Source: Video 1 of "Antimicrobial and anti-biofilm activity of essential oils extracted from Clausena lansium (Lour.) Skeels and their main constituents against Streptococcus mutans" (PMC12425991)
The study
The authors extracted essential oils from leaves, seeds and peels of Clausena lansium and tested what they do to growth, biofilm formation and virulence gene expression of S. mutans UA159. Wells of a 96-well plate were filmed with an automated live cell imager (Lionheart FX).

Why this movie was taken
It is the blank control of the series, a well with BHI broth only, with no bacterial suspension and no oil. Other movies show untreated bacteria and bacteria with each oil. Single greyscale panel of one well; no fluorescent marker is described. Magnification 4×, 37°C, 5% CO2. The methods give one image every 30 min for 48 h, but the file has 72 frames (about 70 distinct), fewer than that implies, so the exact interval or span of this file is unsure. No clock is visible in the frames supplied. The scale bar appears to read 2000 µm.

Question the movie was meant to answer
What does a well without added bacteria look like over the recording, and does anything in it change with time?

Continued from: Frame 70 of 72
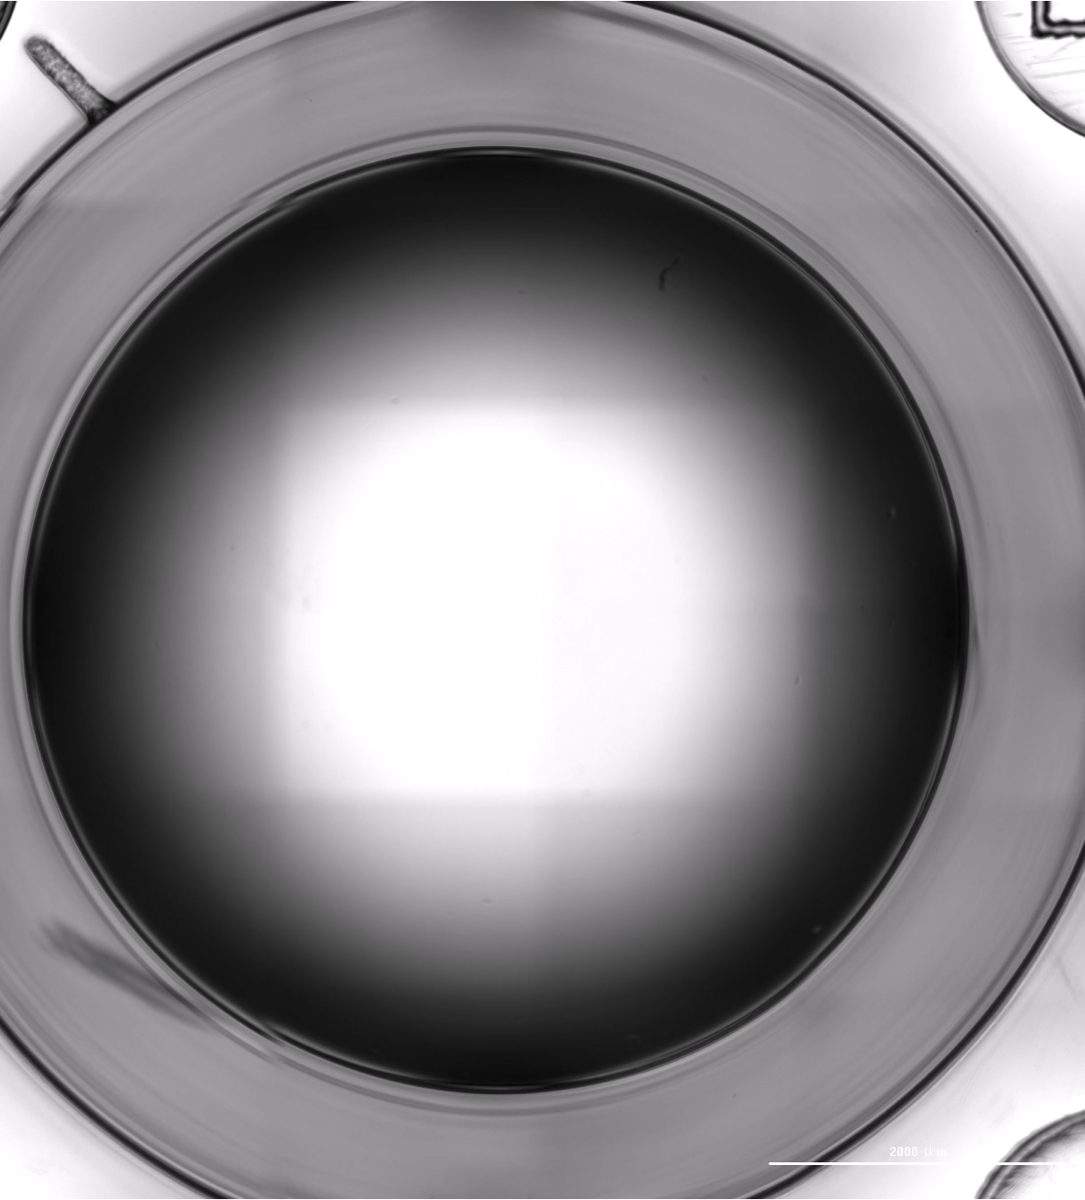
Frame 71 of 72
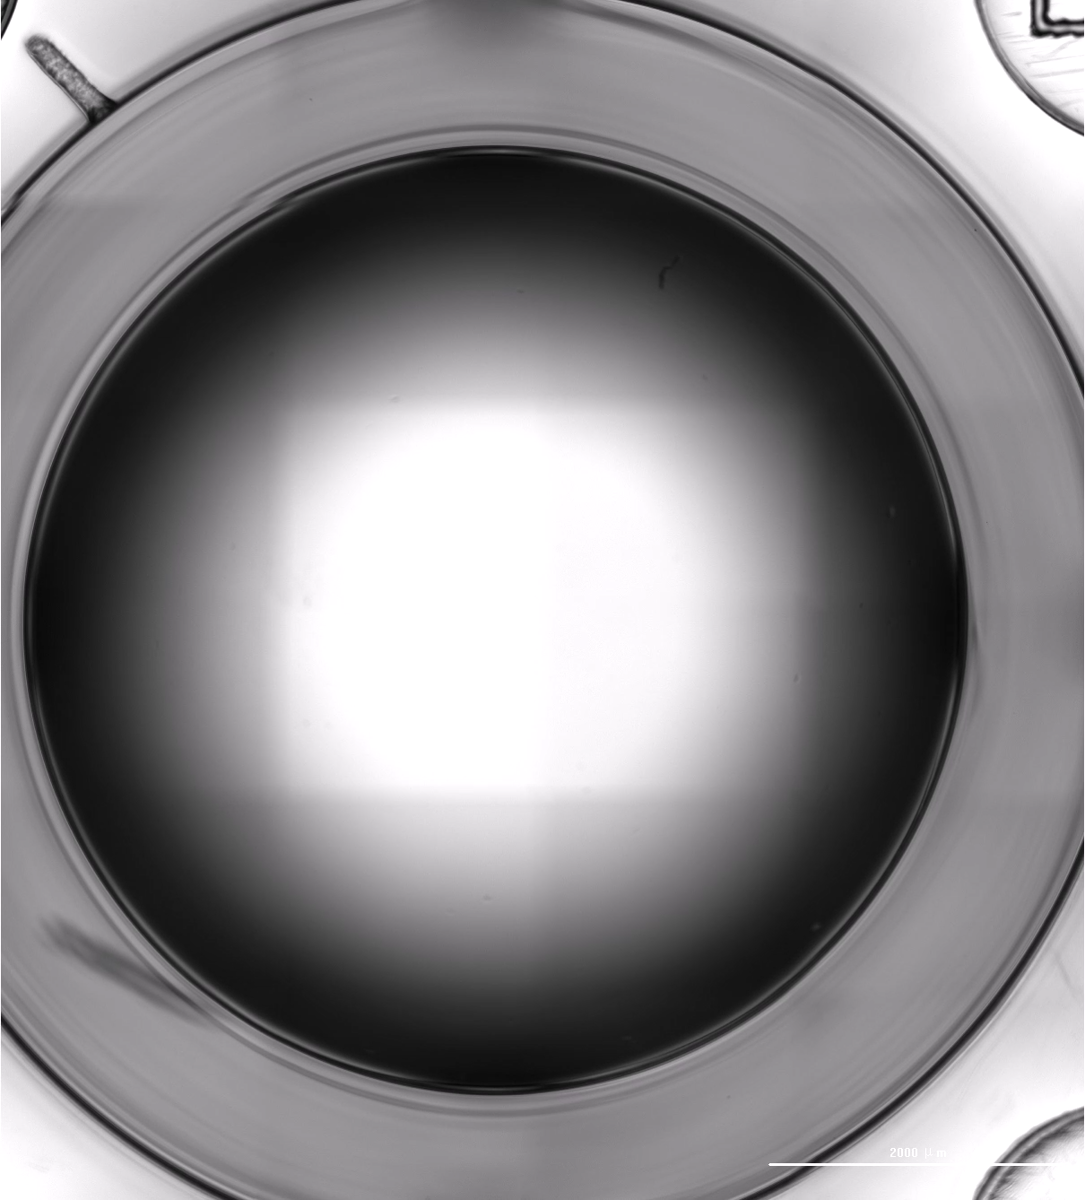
The broth still shows no visible microbial population, and nothing biological changed in this single step. No colony, chain or film has appeared on the floor, the curved mark and lasting specks have not enlarged, and the unsaturated grey zone has not clouded. The small break in the plastic wall's outline has closed again and nearby specks sit very slightly differently, which is the recurring image-tile alignment rather than drifting particles or motile cells.

At 30 minutes per frame, about 35 hours have passed, and a founder doubling every two hours would have left about 185,000 cells, still invisible if dispersed. The interval is uncertain, however: if the file instead spans the full 48 hours, about 47 hours have passed and the same founder would have left roughly 10 million, close to visible clouding. The limit on slow dispersed growth therefore depends on the true timing, and sterility remains unproven.

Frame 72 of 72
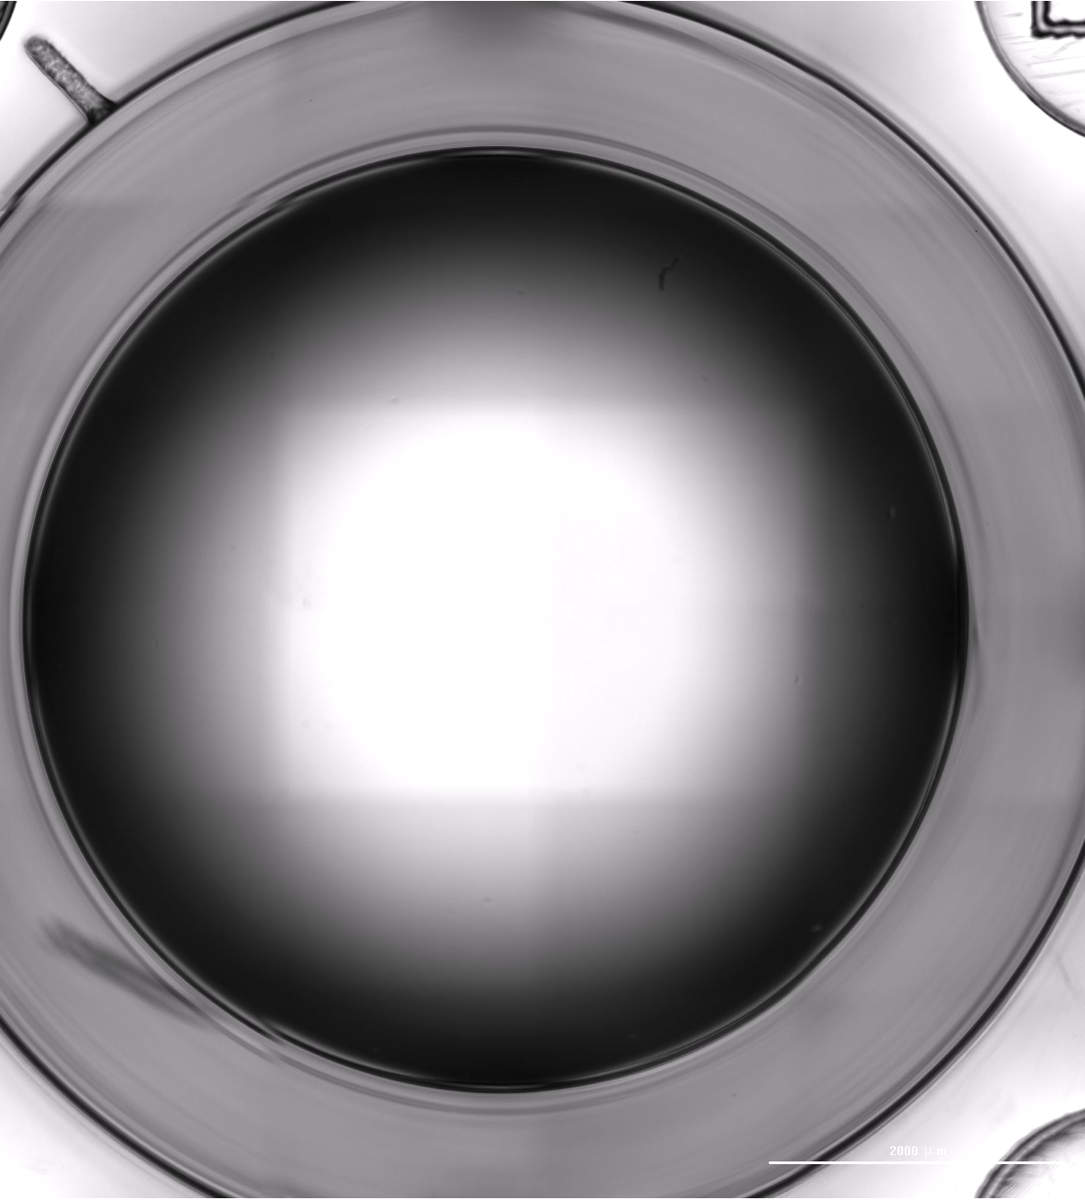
The broth ends the recording with no visible microbial population, and nothing biological changed in this last step. No colony, chain or film has formed on the floor, the curved mark and lasting specks have not enlarged, and the unsaturated ring around the centre has not clouded. The break in the wall's outline has reopened, which is the recurring image-tile misalignment.

Over the whole movie, the one lasting change was a slow, steady steepening of the light gradient: the zone toward the wall lost about a fifth of its brightness, its dark rim widened by about 0.1 mm, and the ring nearer the centre gained about 5%. The surrounding plastic stayed constant, so this is probably the meniscus deepening as water is lost rather than the lamp. Medium, plastic and incubation alone therefore produced no lawn, clumps or clouding here, so such changes in companion wells would need another source, such as bacteria or, in treated wells, oil droplets; a slow darkening confined to the well's edge would not.

At 30 minutes per frame, about 35.5 hours have passed; a founder doubling every two hours would have left about 220,000 cells, unseen if dispersed. Slow or late contaminants remain possible, and only plating or a density reading could test sterility.

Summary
Brain heart infusion broth supplies peptides and glucose at 37°C, so cells able to use it could multiply, cloud it or colonise the plastic. No *S. mutans* was added, and no population became visible. At frame 1 the broth was clear, with one fibre-like mark and few specks. Several specks became easier to see by about frame 14, at fixed positions, and one settled at about frame 30 (about 15 h at 30 min per frame), but they formed no colony, chain or film. At frames 51 and 61 (about 25 and 30 h), small movements of specks accompanied tile-alignment shifts, so they do not show motile cells. By frame 72 (about 35 h, or nearly 48 h if the file spans the full experiment) the broth was still unclouded. By contrast, in the untreated inoculated well of the same series, specks cover the floor by frames 3–4 and the broth is nearly dark by frame 8.

One thing did change throughout. The zone toward the wall steadily lost about a fifth of its brightness, while the unsaturated ring nearer the centre gained about 5%. The plastic around the well stayed constant, so the cause is probably a deepening meniscus rather than lamp or display scaling, and it runs opposite to growth, which dims the centre.

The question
A well without added bacteria looks like clear broth with isolated, non-growing marks, and nothing resembling growth develops. The movie answers this clearly for visible growth: there is no lawn, clump, film or clouding at any time. Change was not zero, because the light gradient steepened from beginning to end and a few faint specks appeared or became sharper.

The movie answers only partly whether the well was sterile. Single cocci are invisible at 4×, the near-white centre can hide slight haze, and sparse or slow dispersed contaminants could escape detection. One well also cannot show how much blanks vary, and the uncertain interval weakens limits on growth rate.

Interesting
1. The broth's light gradient steepened without pause, widening the dark rim by about 0.1 mm. Slow water loss with the liquid edge held on the wall would curve the meniscus and concentrate nutrients and salts; evaporation that varies between wells is known in 96-well plates (PMC8024881). A companion well with a bactericidal dose of seed oil, which also stayed clear, showed the same change, while wells with bactericidal doses of leaf or peel oil brightened in the centre without this rim darkening. I have moderate confidence in a meniscus change and low confidence in its cause. Weighing plates and measuring osmolality would test it.

2. Faint specks became visible after frame 1 and then persisted without enlarging. They are probably settled medium particles or surface marks seen more sharply (moderate confidence), but non-dividing cells within them are not excluded. Filtered broth, DNA or live/dead staining at high magnification, and plating would tell.

3. The fibre-like mark, about 250 µm from end to end, gained no visible deposit, although such surfaces can hold attached cells in other systems. This fits a lack of colonisation by fast-growing contaminants (moderate confidence); a thin cell layer would be missed. Seeding wells with known, small numbers of *S. mutans* would show when growth becomes detectable.

